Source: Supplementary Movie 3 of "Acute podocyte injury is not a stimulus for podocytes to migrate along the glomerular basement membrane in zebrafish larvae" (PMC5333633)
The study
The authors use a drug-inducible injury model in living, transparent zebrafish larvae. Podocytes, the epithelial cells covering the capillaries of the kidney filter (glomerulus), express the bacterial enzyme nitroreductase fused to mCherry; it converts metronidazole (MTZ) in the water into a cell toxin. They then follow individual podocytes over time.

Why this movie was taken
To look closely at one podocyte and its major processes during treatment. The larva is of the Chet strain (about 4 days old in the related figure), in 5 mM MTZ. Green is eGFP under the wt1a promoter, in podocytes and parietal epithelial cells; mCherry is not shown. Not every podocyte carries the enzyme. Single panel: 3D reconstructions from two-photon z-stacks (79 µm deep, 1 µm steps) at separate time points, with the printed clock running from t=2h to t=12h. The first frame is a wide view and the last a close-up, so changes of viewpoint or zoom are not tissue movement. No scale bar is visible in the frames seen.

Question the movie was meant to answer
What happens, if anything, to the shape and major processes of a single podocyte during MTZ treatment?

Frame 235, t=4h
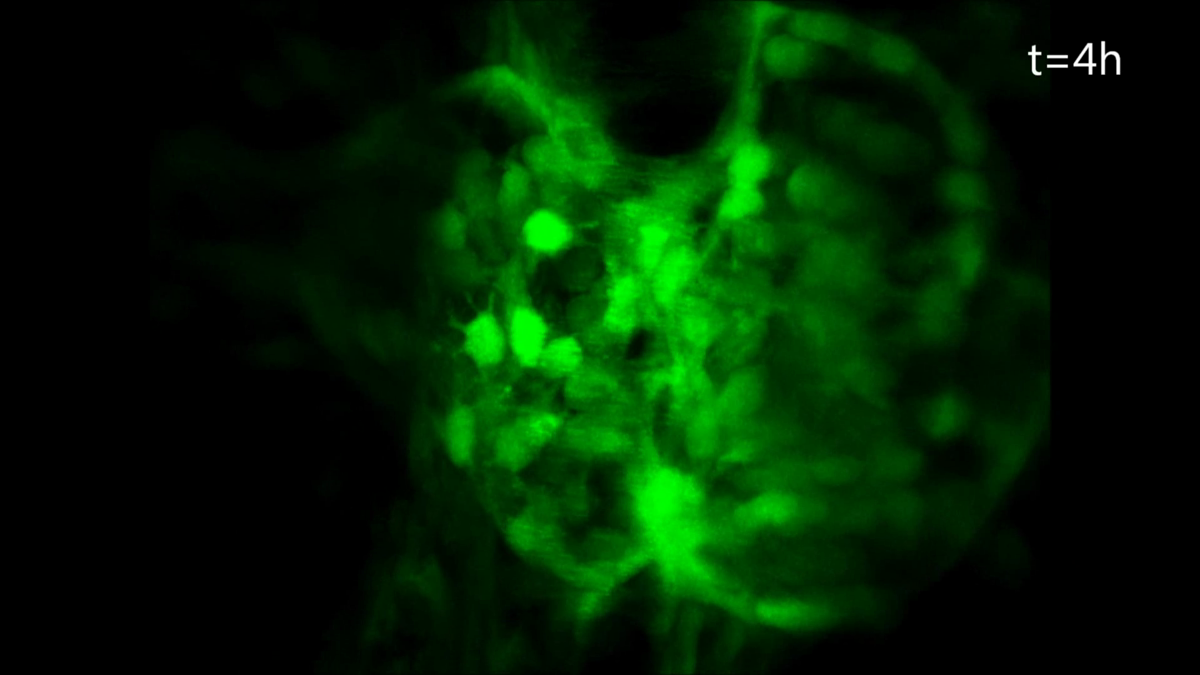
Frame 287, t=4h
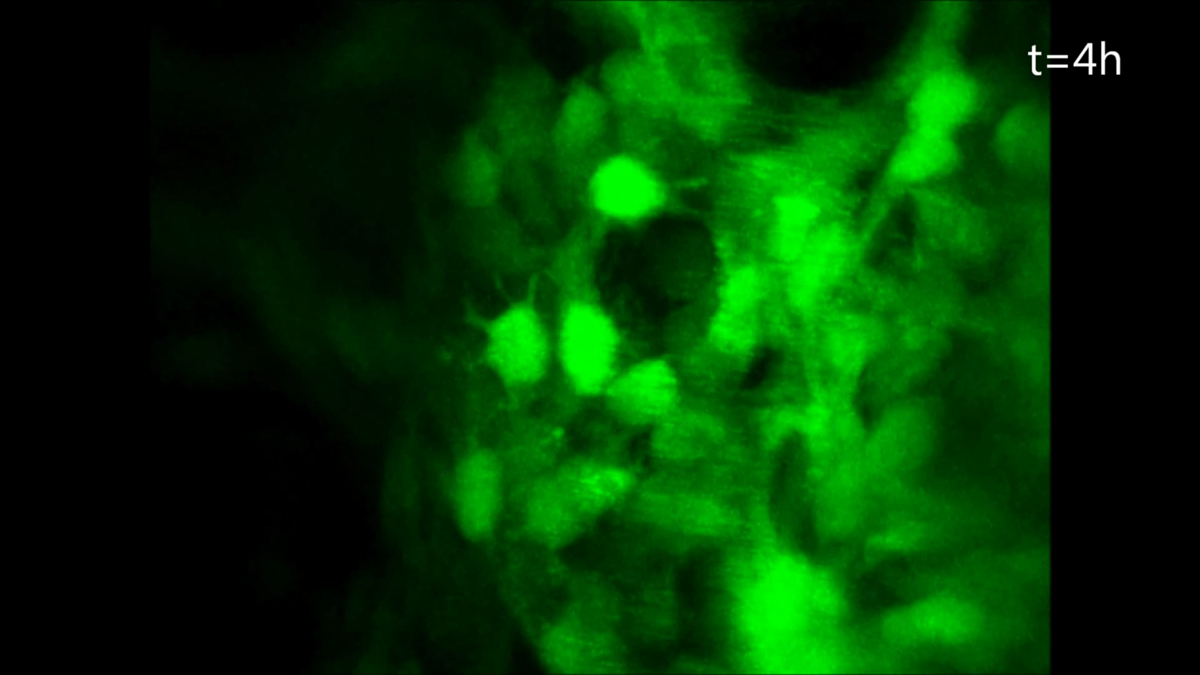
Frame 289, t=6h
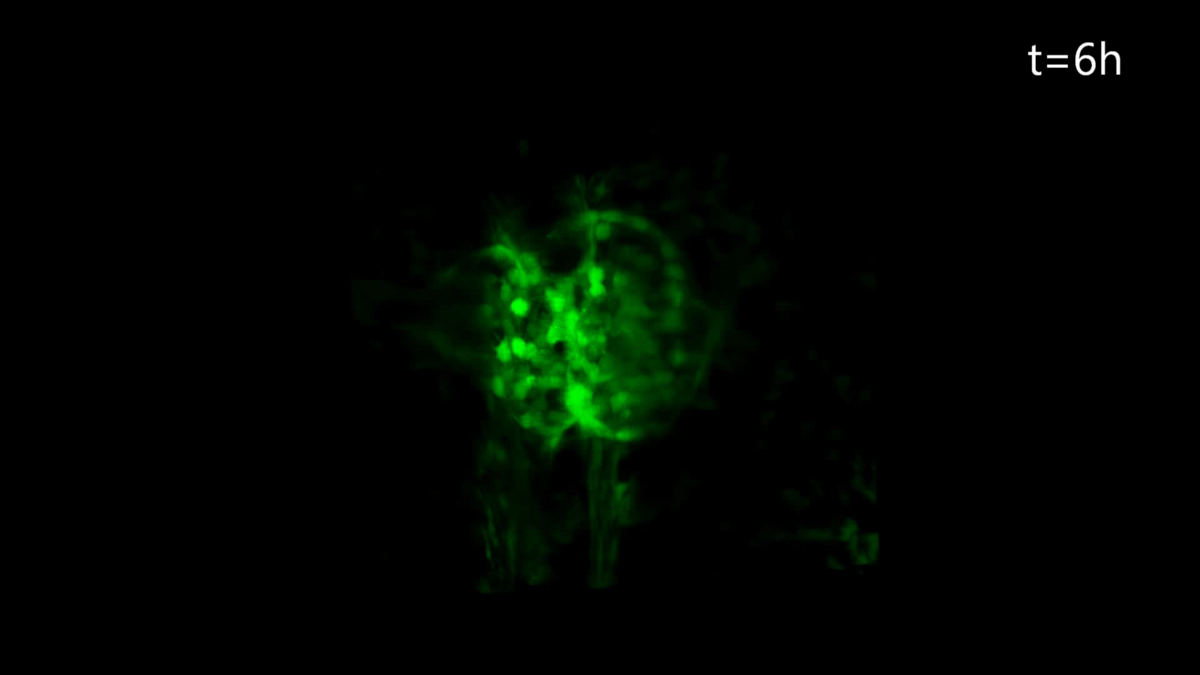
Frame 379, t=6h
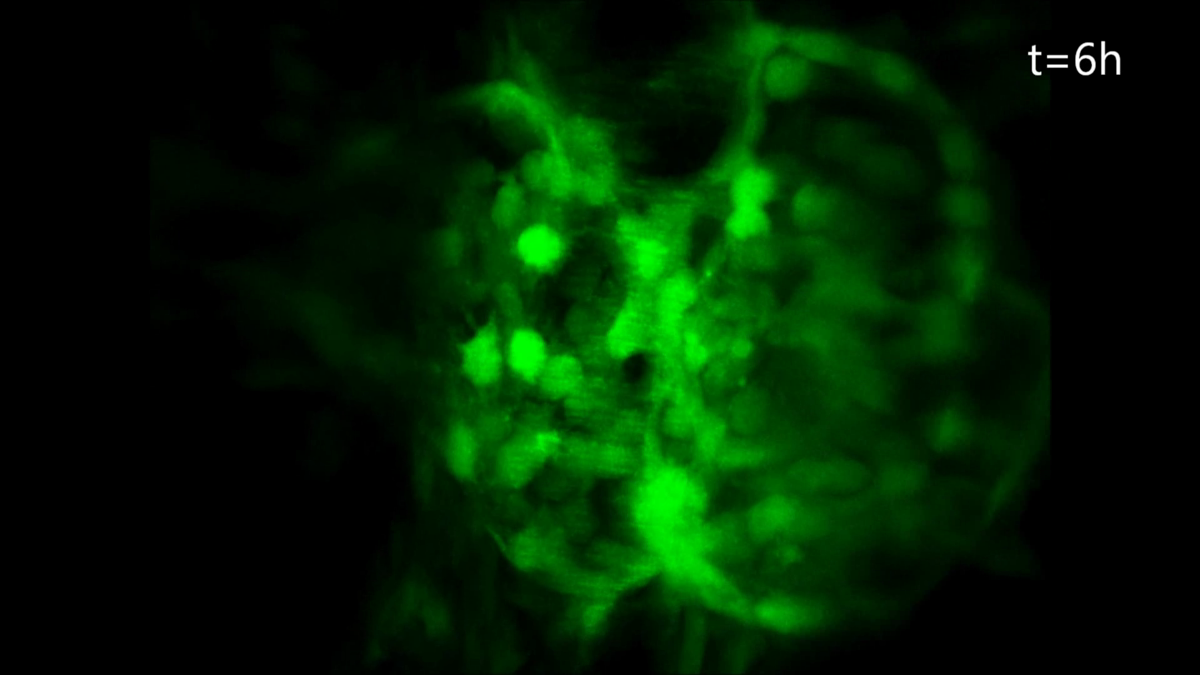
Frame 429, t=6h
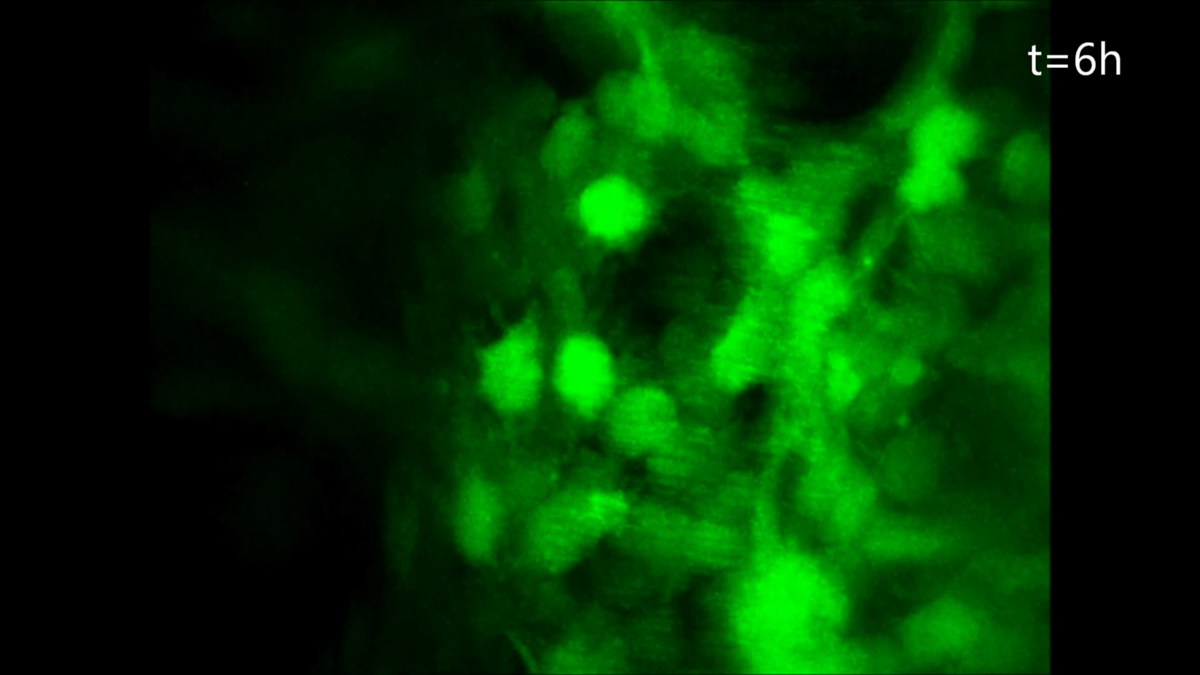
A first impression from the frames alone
One podocyte loses its projections side by side rather than all at once, while its cell body stays in place. The frames show a fan of thin projections at 2 and 4 h, loss of the capsule-facing one by 6 h with others still present, and a compact cell by 8 h that does not visibly regrow them by 12 h. Podocyte major processes are normally long-lived and anchor the cell, so loss of one process before another in a single cell suggests local failure (adhesion or cytoskeleton) and not instant toxic rounding up. That the cell body stays attached without visible major processes is inference: unseen foot processes or thin connections may hold it. The cell's enzyme status is unknown because mCherry is not shown.

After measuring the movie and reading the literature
Kidney filter cell loses arms; order unresolved
In one treated fish, one kidney filter cell loses its long arms over about four hours while its body stays put, as the authors already report; whether the arms go one after another cannot be told from this movie, and small bright beads, cause unknown, then appear around the cell.

Podocytes wrap the filter capillaries with long major processes. The first reader said that one cell lost these arms side by side, pointing to local failure. The tests that would settle it - raw stacks, mCherry for this cell, sampling every few minutes - cannot be run here. What can be checked is 1 cell in 1 larva at 2 h steps.

The loss is real and already published. A clear fan at 4 h is fainter at 6 h and no longer continuous at 8 h, while the body keeps its distance from its neighbour within about 2 px in 68 up to 8 h. Later the cells overlap and position is unknown.

The order is unresolved. Of four process bearings at 4 h, three stay above noise at 6 h, including the left one, which fades near the body (0.189 to 0.051) but not further out (0.107 to 0.104). The fourth, lower left, falls to the threshold, and traces of the upper processes survive at 8 h. Those two facts favour a stagger. Yet the same measure misses processes that are visible at neighbouring times. The paper's Figure 3d appears to show the same cell turned by 180 degrees, and its 4:00 slice still holds the side-pointing processes. I place that slice at movie 6 h because three beads fit figure 6:00 to movie 8 h; but the match was made by eye, figure 8:00 fits 10 h and 12 h alike, and process bearings alone would also allow movie 4 h. I give 65% that the order is only apparent or unresolvable, 30% that it is real.

The authors report this loss in non-detached podocytes in 77.1% of treated larvae against 8.2% of enzyme-negative ones. Cause in this cell is inferred from those groups. Local failure within one podocyte is also described in rats by electron microscopy, for foot processes.

Round beads of about 1 um appear around the cell at 8-12 h, also in single slices, and the passages read do not describe them. Bright spots rise in 2 of 2 treated movies and not in 1 of 1 control at the two stricter thresholds; at the loosest, treated and control do not separate. Bead bearings fit process bearings no better than chance (p = 0.45). So beads are seen; that they are broken processes is untested, and I give it 25%.

Decisive test: raw stacks every 5-10 min between movie hours 4 and 8 with mCherry and a membrane label, in treated enzyme-negative siblings too.

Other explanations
1. True process-by-process loss. For: lower-left bearing near threshold at 6 h, upper trace at 8 h. Against: side processes in the figure slice; unstable detection; 1 cell. 30%. Even if true, adhesion or cytoskeletal failure is untested.
2. Pure focus or rendering loss of all processes. Against: beads of about 1 um are sharp at 8-12 h and the figure slices lose the processes too. 5%.
3. Imaging or age rather than the enzyme. Against: 77.1% against 8.2% of larvae; but retraction does occur in controls, and this cell's enzyme status is not shown. 8%, a question of cause separate from the order.
Beads, a separate question: (a) processes breaking up, 25%. For: they appear as processes vanish, the brightest near the bearing of the upper-left process (114 against 106 deg). Against: bead bearings as a set are no closer to process bearings than chance (p = 0.45). (b) debris or vesicles from this or neighbouring cells, or material taken up by other cells: not excluded and together more likely.

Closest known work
PMC5333633 (source, opened): same cell, same loss of processes without detachment. Left over: beads visible but not described, and order not addressed.
PMC4264519 (passages opened): rat podocytes, electron microscopy; detachment and firm attachment in microdomains of one podocyte. Same idea of local failure in one cell; differs in foot processes, fixed tissue, hypertrophic stress. A local failure within one podocyte would therefore not be a new idea.
PMC6050355 (passages opened): review from the same group, stationary healthy zebrafish podocytes and the MTZ model; no beads in the passages read.
PMC8548465 (passages opened): review, podocyte detachment in intravital imaging; no single-process timing in the passages read.
PMC7349539, PMC12346890 (abstract openings only): injured podocytes release vesicles.
Not opened: Brahler et al. (cited by the source: process retraction and detachment in mice). PMC5553195 and PMC3968489, the likely nearest imaging papers, could not be opened.

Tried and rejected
Tracking at 10-12 h failed. Bead-to-process bearing test: mean gap 10.6 deg, p = 0.45. Spot counts at matched scale: threshold 0.2, Movie 3 3, 2, 2, 7, 7, 6 at 2-12 h; Movie 2 2-4 in frames 1-4, 4-9 from frame 5; control 1-3. Threshold 0.3: Movie 3 0-1 then 2-3; Movie 2 0-1 to frame 8, then 0-3; control 0 throughout. Threshold 0.15 goes against: Movie 3 15 at 2 h and 16 at 10 h, control 9 to 21 and highest in the last frame. Regions differ in area (about 64, 127-223 and 334-363 thousand px), and spots were not hand-checked as beads. Figure 8:00 against movie 8 h was rejected (scales 6.7-19.5 px/um); equal clock times at 6:00 and 4:00 were not tested numerically, and process bearings alone would also fit figure 4:00 to movie 4 h.

